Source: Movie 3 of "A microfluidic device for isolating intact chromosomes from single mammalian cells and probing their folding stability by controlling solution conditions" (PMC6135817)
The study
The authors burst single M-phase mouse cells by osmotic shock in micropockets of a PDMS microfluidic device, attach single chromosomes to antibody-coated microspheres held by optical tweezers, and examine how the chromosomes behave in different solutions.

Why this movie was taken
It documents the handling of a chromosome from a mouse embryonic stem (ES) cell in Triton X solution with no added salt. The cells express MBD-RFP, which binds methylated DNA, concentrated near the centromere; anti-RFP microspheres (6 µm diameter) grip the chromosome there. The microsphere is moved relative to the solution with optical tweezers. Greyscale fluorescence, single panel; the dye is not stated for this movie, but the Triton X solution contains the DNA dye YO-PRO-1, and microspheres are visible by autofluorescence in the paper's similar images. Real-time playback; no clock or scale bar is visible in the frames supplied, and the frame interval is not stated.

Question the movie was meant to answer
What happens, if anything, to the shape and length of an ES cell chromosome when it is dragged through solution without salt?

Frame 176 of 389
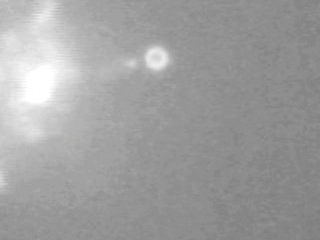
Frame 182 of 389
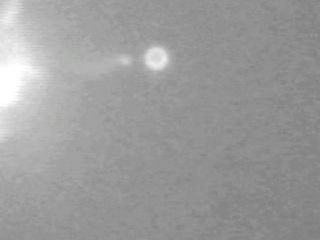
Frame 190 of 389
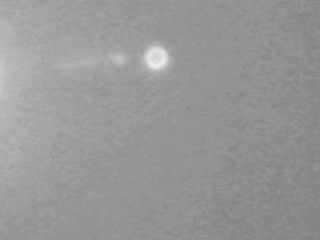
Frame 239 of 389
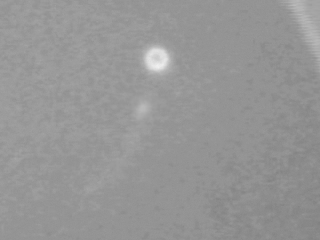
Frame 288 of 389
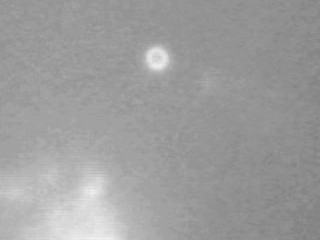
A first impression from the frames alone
The tether carries so little DNA signal that it may be one or a few nearly bare DNA molecules drawn from satellite repeats. The frames show the gap reaching about 19 µm with no clear signal in it, while the knot remains recognisable. From established knowledge, B-form DNA is 0.34 nm per base pair, so a single straight naked duplex of 19 µm would need only about 55 kb. That is a tiny part of a mouse chromosome and less than its pericentromeric satellite arrays. The long gap could therefore form without unfolding much of the chromosome. My inference is that the microsphere holds a few MBD-RFP-bound sites and pulls satellite chromatin out of the knot. MBD-RFP sliding along DNA could also lengthen the gap, but the repeated return of the knot argues against sliding alone. If the tether is this thin, the apparent softness of the whole chromosome partly reports the grip point.

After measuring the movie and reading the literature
Dark gap cannot reveal a bare DNA tether
In the one salt-free movie, a dragged stem-cell chromosome's bright knot moves up to about 19 micrometres from its bead across a dark gap, but this hazy film could hide hundreds of times more DNA than one bare molecule, so it cannot show how thin the link is.

What cannot be tested comes first: this film has no force reading, no calibrated DNA dye and no histone label, so neither strand number nor nakedness can be measured. It is also one chromosome in the only salt-free ES movie (1 of 1).

The gap itself is real. The chromosome's bright knot starts against the bead and separates as the bead is dragged. Bead centre to knot goes from 25 px to a peak of 86 px near frame 311, then back to about 58-62 px. At about 0.26 µm/px, from the bead and the supplement's scale bar, the gap peaks at about 19 µm and shortens to about 12 µm.

Its darkness holds only in part. At the longest gap (298-336, 39 frames) the line signal was 2.8 grey levels, equalled or beaten by 10 of 27 blank control directions. At 352-389 it was 11.7, above all 27 controls, against about 82 for the arm, so a faint thread is probable there, although the split halves were less clear.

The step to bare DNA fails on sensitivity. Lines added to blank directions were found every time at half the arm's brightness, in 18 of 27 at 0.3 and 5 of 27 at 0.1. About 0.3 of the arm is roughly 900 kb per µm if the body is the smallest mouse chromosome, an assumption. One naked duplex holds about 3 kb per µm. So 55 kb is only a lower bound on the DNA in the gap, not a measurement. The probable later signal would, if real, mean far more than a few duplexes.

No gap appears in Movie 4 with 100 mM KCl (10 of 10 sampled frames) or in Movie 2, a fibroblast chromosome without added salt (18 of 18).

The source paper already draws this arrangement at high salt. Fig. 4a marks the bead attachment and pericentromeric region as separate points with a gap between, and Figs 5 and S4a show the bright region displaced along a faint DNA-stained thread. Fig. S3 goes the other way, with a compact pericentromere near the bead. The text attributes the stretching in this movie to shear and argues for multiple antibody bonds.

The best reading is soft chromatin drawn out near the grip. Human centromeres are reported almost ten-fold softer than the whole chromosome. That apparent softness partly reports the grip is a fair caution, but it is untested.

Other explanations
1. One or a few nearly naked duplexes: about 12%. For: no signal at the longest gap; 19 µm is about 56 kb of naked DNA. Against: the film would reliably miss anything below about 0.3 of the arm, roughly 900 kb/µm if the visible body is one small chromosome (2 x 61 Mb assumed), while one duplex holds about 3 kb/µm; the probable faint signal in 352-389, if real, is hundreds of kb/µm, far too much for a few duplexes; multiple antibody bonds are argued by the authors. Not excluded.
2. Knot is a neighbour's, or the link is debris: about 12%. For: Fig. 5 shows two chromosomes entangled by short arms, and this chromosome came out of a clump. Against: the knot begins on the bead.
3. MBD-RFP sliding or bond slippage alone: about 5%. For: net lengthening. Against: shortening from 86 to about 60 px.
4. Focus, codec or halo hides a link as bright as the arm: about 3%. For: blurred frames and total knot signal falling from 4553 to 2938. Against: arm and knot stay visible in the same stacks, and arm-bright lines were recovered 27/27.

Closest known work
PMC6135817 (source, opened): nearest result. Same gap between bead and pericentromere in Figs 4a, 5 and S4a; those are at 0.5-0.75 M NaCl. What is left is only that the same gap forms in one ES chromosome without added salt, within the stretching the authors already report.
PMC13658011 (opened, passages): human mitotic centromeres almost an order of magnitude softer than the whole chromosome. Same: a soft centromere. Differs: human, pulled by beads at forces not below 50 pN, no thin tether.
PMC9117150 (opened, passages): human chromosomes held by biotinylated telomeres elongate and soften at 480 mM KCl. Differs: telomere grip, high salt.
PMC10370071 (opened, passages): mouse major satellite carries well-phased H3K9me3 nucleosomes; no mechanics.
PMC3338505, PMC8565832, PMC9700735 (openings only): ultrafine centromeric bridges and tension-dependent remodelling by PICH; different setting.

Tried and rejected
View_frames with gain 2 saturated everything, so I used background-subtracted stacks. A first gap measurement with only 9 px left out beside the knot gave 35, 30, 8, 7, 14 and 23 in six periods, suggesting dilution with stretch; short gaps are contaminated by bead and knot halos, so that claim is dropped. My first statement that a link of a quarter to a third of arm brightness 'would be seen' was too strong: 0.3 was found in only 18 of 27 trials. I had also called frames 352-389 merely suggestive; with 27 controls they are above all of them, so this is now probable. No worm-like-chain fit: drag speed after frame 190 and frame rate are unknown.

